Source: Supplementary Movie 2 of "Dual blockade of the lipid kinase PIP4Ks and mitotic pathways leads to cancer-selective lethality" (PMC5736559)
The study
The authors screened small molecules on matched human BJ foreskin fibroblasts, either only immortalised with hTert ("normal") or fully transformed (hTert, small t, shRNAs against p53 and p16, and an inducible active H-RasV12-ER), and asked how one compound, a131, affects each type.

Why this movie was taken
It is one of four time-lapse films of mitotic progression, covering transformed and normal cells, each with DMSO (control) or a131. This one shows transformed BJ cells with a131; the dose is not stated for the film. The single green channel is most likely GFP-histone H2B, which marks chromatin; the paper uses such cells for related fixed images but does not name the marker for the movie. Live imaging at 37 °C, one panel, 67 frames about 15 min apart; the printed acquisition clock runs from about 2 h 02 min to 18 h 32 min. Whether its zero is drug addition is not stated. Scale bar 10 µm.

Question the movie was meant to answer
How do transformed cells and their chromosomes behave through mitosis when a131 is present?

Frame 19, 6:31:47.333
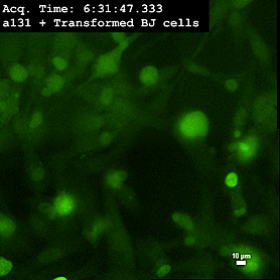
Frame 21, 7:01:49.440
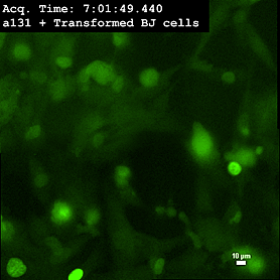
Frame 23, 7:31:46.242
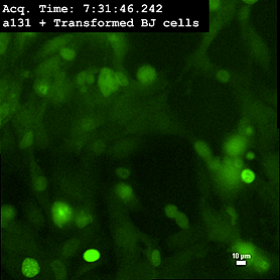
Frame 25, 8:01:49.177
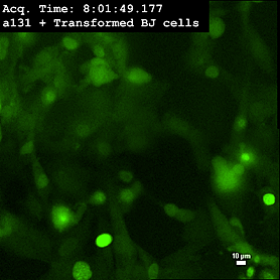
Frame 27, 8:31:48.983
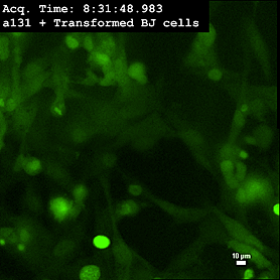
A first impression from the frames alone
Coarsely mottled nucleus keeps its crisp edge for about three hours and then enters mitosis. Seen: a large round nucleus (roughly 17 µm) with coarse bright granules is present from about 6:31 and remains granular and sharply bounded until about 9:46; at the same edge position it becomes bright clumps in a diffuse body at 10:01. Other cells in this film go from a smooth nucleus to condensed strands within one interval. Established: H-RasV12 can induce senescence-associated heterochromatin foci in fibroblasts, and loss of p53/p16 lets cells bypass arrest; alternatively, a prolonged prophase or antephase produces granular chromatin. Inference: either a Ras-type heterochromatic nucleus is still able to divide, or mitotic entry itself is slow in a subset of cells. Neither is covered by the background.

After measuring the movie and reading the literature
Speckled nucleus before mitosis is probably ordinary
One large speckled nucleus stays sharp-edged for about three hours and then probably enters mitosis at the picture's edge, but similarly speckled nuclei occur in all four films and two of five other cells followed into mitosis were steadily, if slightly less, speckled beforehand, so nothing unusual is shown.

First, the limits: this is one nucleus, its entry into mitosis is cropped by the image edge, and no other cell could be followed for three hours before mitosis.

The first reader saw a large mottled nucleus stay crisp for about three hours and then divide, and proposed Ras-type heterochromatin able to divide, or slow mitotic entry.

The nucleus is real. It enters at the left in frame 18, crosses to the bottom edge and is a cap by frames 31-32. Its texture is 0.115-0.159 of signal, against about 0.05 for noise. The granule pattern repeats from one scan to the next (r 0.70-0.75 in 3 of 3 pairs; null maximum 0.62), but not demonstrably over longer gaps. A mitotic cell then appears at the same horizontal position, with light compatible with the same cell. I leave 20% for a different cell.

The claimed contrast with smooth neighbours fails. Sharp, bright nuclei this textured make up about half the detections in this film and in untreated transformed cells, 22% in untreated normal cells and 72% in a131-treated normal cells (repeated detections, not noise-matched).

Cells known to divide give a more mixed answer. I followed 5 in the other films. Two, one of them untreated, are steadily mottled for at least 1 h 45 min (0.083-0.121) and then condense; by the same measure the a131 nucleus is 0.117-0.143, somewhat higher. The untreated normal cell is smoother until its last interval. A final rise is clear in 2 of 5 cells, suggestive in one. The a131 nucleus shows no rise in frames 20-29, which speaks only weakly against drawn-out prophase.

I conclude, at about 75%, that this is ordinary in-focus interphase chromatin before ordinary mitotic entry. A prolonged prophase-like state gets about 10%. Dividing senescence-type heterochromatin gets about 2%: the granules are fine and many, and normal cells without Ras show equal texture. Cause, cell-cycle phase and drug dependence are untested.

The paper times mitosis only from envelope breakdown and what I read does not discuss pre-mitotic texture. Prolonged prophase-like states are known after MCPH1 loss, about 195 min, and PLK1 inhibition. Nothing is established as new here. A Cdk1 sensor with phospho-H3, in unclipped cells followed for at least four hours, would settle it.

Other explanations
1) Prolonged prophase-like state (slow mitotic entry), about 10%. For: texture slightly above the pre-mitotic controls; MCPH1 loss gives 195 min of such a state; one a131 normal cell rises 0.155-0.176-0.233 over its last three frames, so prophase may span more than one interval there. Against: no strands and no rise over frames 20-29; equal or higher texture in many other nuclei.
2) SAHF-like Ras heterochromatin able to divide, about 2%. For: active Ras with p53/p16 knocked down. Against: many fine granules rather than a few large foci; equal texture in normal cells. No H3K9me3/HMGA mark.
3) Remainder, about 13%: other or undefined chromatin states.
Independent of these: the mitotic cell is a different cell coming from below, about 20%. For: cropped transition; this cell moved up to about 30 px in one interval. Against: same x, immediate succession, compatible light.
Noise or compression as sole cause: rejected, one-interval correlations exceed the null maximum in 3 of 3 pairs.

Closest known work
PMC5638862 (opened passages), nearest: MCPH1-depleted HeLa H2B cells hold prematurely condensed chromatin for 195 min in G2, envelope intact, on-time entry. Same: textured nucleus for about three hours before breakdown. Differs: gene depletion and true condensation.
PMC11962124 (opened passages): PLK1 inhibition, hours-long prophase-like state with progressive condensation; ours shows no progression.
PMC10338514 (opened passages): late G2/early prophase chromatin and nuclear-shape changes in HeLa; no drug-induced delay.
PMC6362808 (opened passages): SAHF follow arrest in oncogene-induced senescence and are not observed in non-transformed replicating cells.
PMC2904742, PMC8673838: search abstracts only.
Left as new: nothing established; only the untested possibility that a131 does this, from one clipped cell.

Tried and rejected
Automated tracking in a check lost or swapped the mottled nucleus after frame 23, two Movie 4 nuclei and the Movie 1 cell at frame 9; discarded. Masks in frames 31-32 merged with background. A search for mitotic entries gave 10 candidates; 5 were edge-clipping or wrong links, or had no continuous pre-mitotic nucleus, and were dropped by eye; 5 were measured. Of those, one Movie 4 track is only 3 frames long, and another jumps to a larger, probably different or overlapped nucleus before frame 55, so only frames 55-58 (0.067-0.134) count. Multi-scan granule persistence fell inside the null for the two longest gaps, so the first report's claim was narrowed. The highest texture values in this film (to 0.434) are mostly blurred rounded or mitotic cells and were not used. The edge cell is last clearly visible around frames 42-43, about 2 h 15 min after frame 33 (the first report said 2.5 h); its fate is unknown.

